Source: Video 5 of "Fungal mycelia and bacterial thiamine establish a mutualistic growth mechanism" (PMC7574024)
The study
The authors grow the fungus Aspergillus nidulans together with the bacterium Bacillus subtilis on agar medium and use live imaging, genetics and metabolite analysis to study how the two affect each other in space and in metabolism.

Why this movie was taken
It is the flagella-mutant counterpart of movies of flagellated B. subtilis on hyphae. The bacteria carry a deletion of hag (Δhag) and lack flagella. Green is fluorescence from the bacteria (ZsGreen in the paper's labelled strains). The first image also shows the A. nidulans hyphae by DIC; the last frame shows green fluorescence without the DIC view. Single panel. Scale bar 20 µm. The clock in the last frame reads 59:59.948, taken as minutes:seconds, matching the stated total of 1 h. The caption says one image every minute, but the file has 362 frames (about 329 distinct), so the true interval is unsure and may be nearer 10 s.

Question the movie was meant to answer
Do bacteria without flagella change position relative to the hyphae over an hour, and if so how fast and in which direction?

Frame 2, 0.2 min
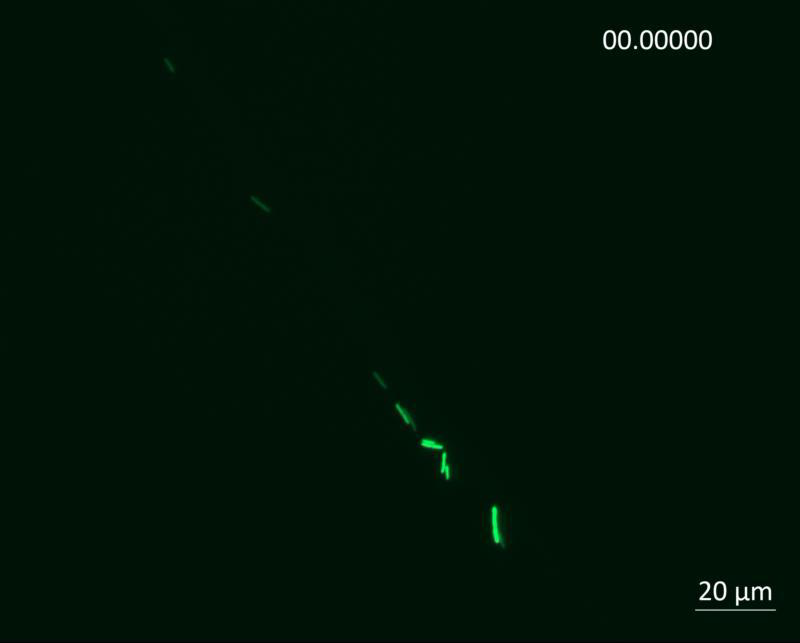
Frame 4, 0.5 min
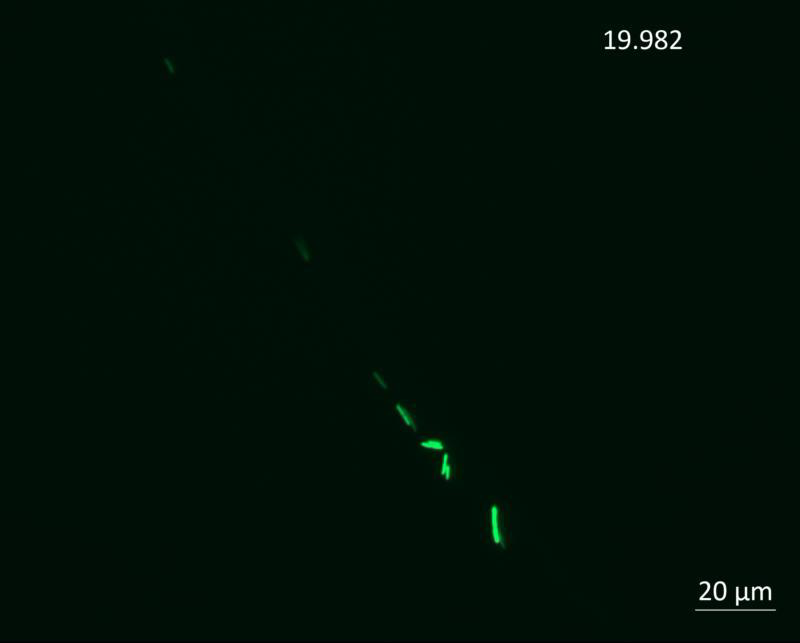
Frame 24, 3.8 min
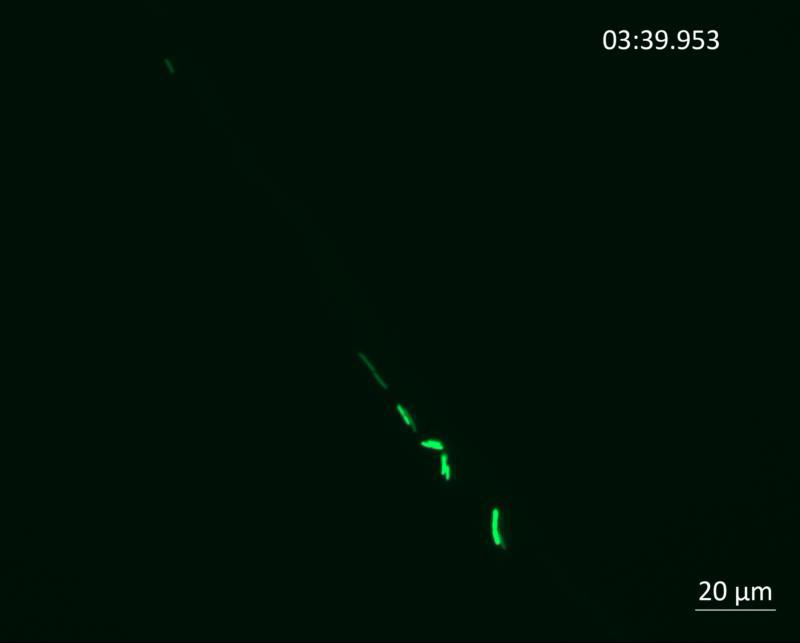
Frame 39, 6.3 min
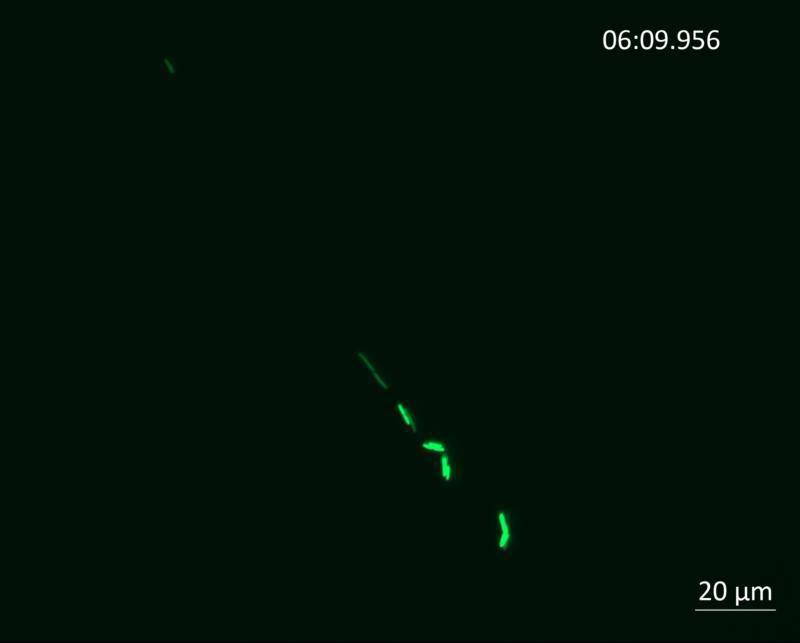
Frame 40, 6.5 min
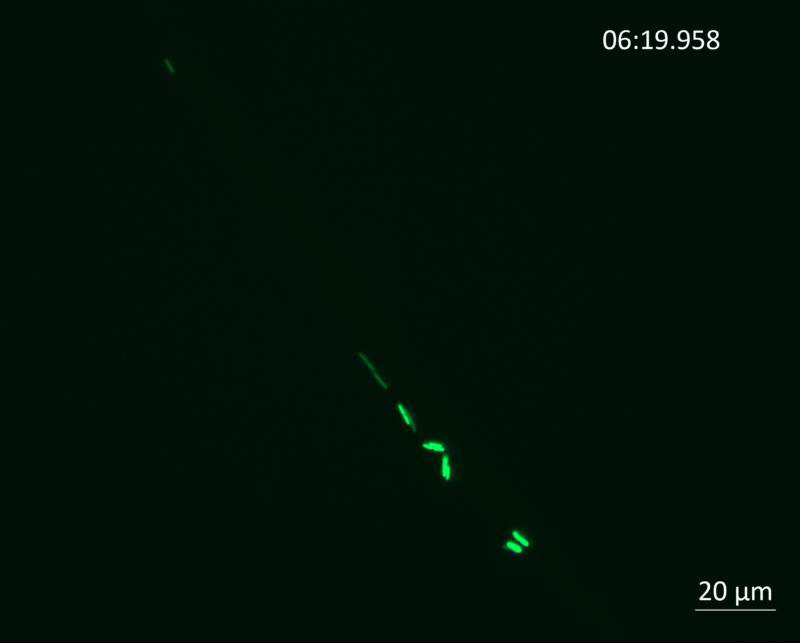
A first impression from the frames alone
Bacteria without flagella travel long distances along the hypha, always the same way. Seen: separate Δhag cells (first dim rod, upper dim rod, two short bright cells, a longer newcomer, a late dim arrival) each move tens of µm along the hypha in bouts of about 0.6-2 µm/s, all away from the visible septum, while neighbours stay still. Known: without Hag there is no swimming, and diffusion of a rod has no preferred direction. Inference: the cells are cargo in a directed liquid film, so the fungal surface may transport bacteria that cannot swim. The driver (hyphal water uptake or tip growth, evaporation, tilt) is unknown. It also means that slow drift must be subtracted when flagella-dependent travel is measured.

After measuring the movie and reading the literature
Bacteria without flagella drift toward the fungal tip
On the one fungal thread filmed, all eight bacteria or small groups that travelled more than 10 µm, although unable to swim, moved in stop-and-go runs of about 1 µm/s toward the growing end; the source paper already reports this drift, but at a printed speed about sixty times lower than its own kymograph shows during a run.

First, what could not be tested: there are no beads, killed hyphae, or hyphae pointing other ways under controlled tilt, so the cause of the movement is open, and everything rests on one hypha.

What is seen is clear. These bacteria lack flagellin and should not swim, yet a kymograph along the occupied flank shows them sitting for minutes, running, and stopping again. Eight of eight cells or pairs that travelled more than 10 µm went the same way, six of them more than 40 µm. Fast steps have a median of 1.04 µm/s and reach 2.05 µm/s. Among steps with stable object size, 44 above 3 µm are forward and none backward. 'Always' is too strong: the bottom cluster slips back a few µm, and the fading middle cluster gives a jumping centroid with a net backward sum that cannot be scored. Resting cells are fixed to under 0.1 µm, and a mover overtakes a parked neighbour.

Flagellated bacteria in Video 2 go both ways, at 20-25 µm/s, so the method sees reversals when they occur, and regained swimming is unlikely here. Passive carriage in a liquid film, with cells pinned and released singly, is the best reading, but the film was not imaged. Different cells crossed the same stretch at several-fold different speeds, so a single steady stream is too simple. The neighbouring hypha points the same way, so a fungal pull cannot be separated from evaporation, tilt or drainage. Against a general conveyor, microcolonies in Video 8 shift outward and inward equally, and mutant colonies spread no faster than bacteria alone.

The source paper reports the finding: text, caption and Fig S3C describe mutant flow toward the tips. What does not fit is the number. It prints 0.018 µm/s, while the arrows on its own kymograph give 0.94 and 1.15 µm/s, as do my tracks. One sixtieth of their mean is 0.017, so a minute/second slip is plausible; averaging over rests is the alternative, and the Methods passages do not settle it. During runs the mutant moves at about 3.5% of the flagellated 30 µm/s, not 0.05%. That flagella dominate still stands.

Liquid films that move bacteria on hyphae (PMC13637486) and flow that carries non-motile cells on devices (PMC9476585) are known. I score this as in the source paper, with a speed correction left over.

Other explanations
Modes:
1. Regained motility or contaminating flagellated cells, under 5%: the Video 2 control, seen by the same kind of kymograph, reverses and goes both ways at 20-25 µm/s. 10 s sampling could miss a very fast cell.
2. Stage or image drift, under 1%: resting cell SD under 0.1 µm.
3. Pushing or sliding by growth of hypha or neighbours, about 10%: lone cells run at 1 µm/s between resting ones, against; it may explain small moves within clusters and the two-way microcolony moves in Video 8.
4. Other or unknown, about 10%.
Drivers, if film flow:
5. Room-driven (evaporation, tilt, agar drainage), about 45%: the neighbouring hypha in the DIC frame points the same way, so tip direction and room direction are confounded. No control.
6. Fungus-driven (water uptake at the tip), about 35%: no control.
7. One global pulse moving all cells at once: not supported (p = 0.87).

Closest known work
Nearest is the source, PMC7574024 (opened): same movie, same direction, called flow. Left as new: run speed of about 1 µm/s instead of the printed 0.018 µm/s, and the stop-and-go, unsynchronised, overtaking pattern, which the passages read do not describe although Fig S3C's kymograph shows pauses.
PMC13637486 (opened, passages): pulsing liquid films on Pythium hyphae move bacteria and can invert their flow, 5 of 26 observations; flagellated bacteria, not one-way.
PMC9476585 (opened, passages): hydraulic flow carries non-motile cells in thick films on printed devices, not in narrow ones; no hypha.
PMC13300857 (opened, passages): non-flagellated S. aureus spreads on A. flavus in surfactant-linked waves; authors argue against bulk flow as the main mechanism.
PMC5780524 (opened, passages): motile bacteria swim in hyphal liquid; pushing by growth considered.
PMC12718235 (opened, passages): flagellated cell speeds on Pythium.
PMC5462819 and PMC1501027: search results only, not opened.

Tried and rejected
Stage drift (resting cells fixed). Synchronised pulses (no excess). Repeated frames (no identical consecutive frames; near repeats not excluded). A one-minute interval (clock and event spacing in Fig S3C agree with 10 s). Outward bias of Δhag microcolonies in Video 8 (none; first script failed). Tipward excess in flagellated Video 2 (none: 14 tip, 31 base segments).

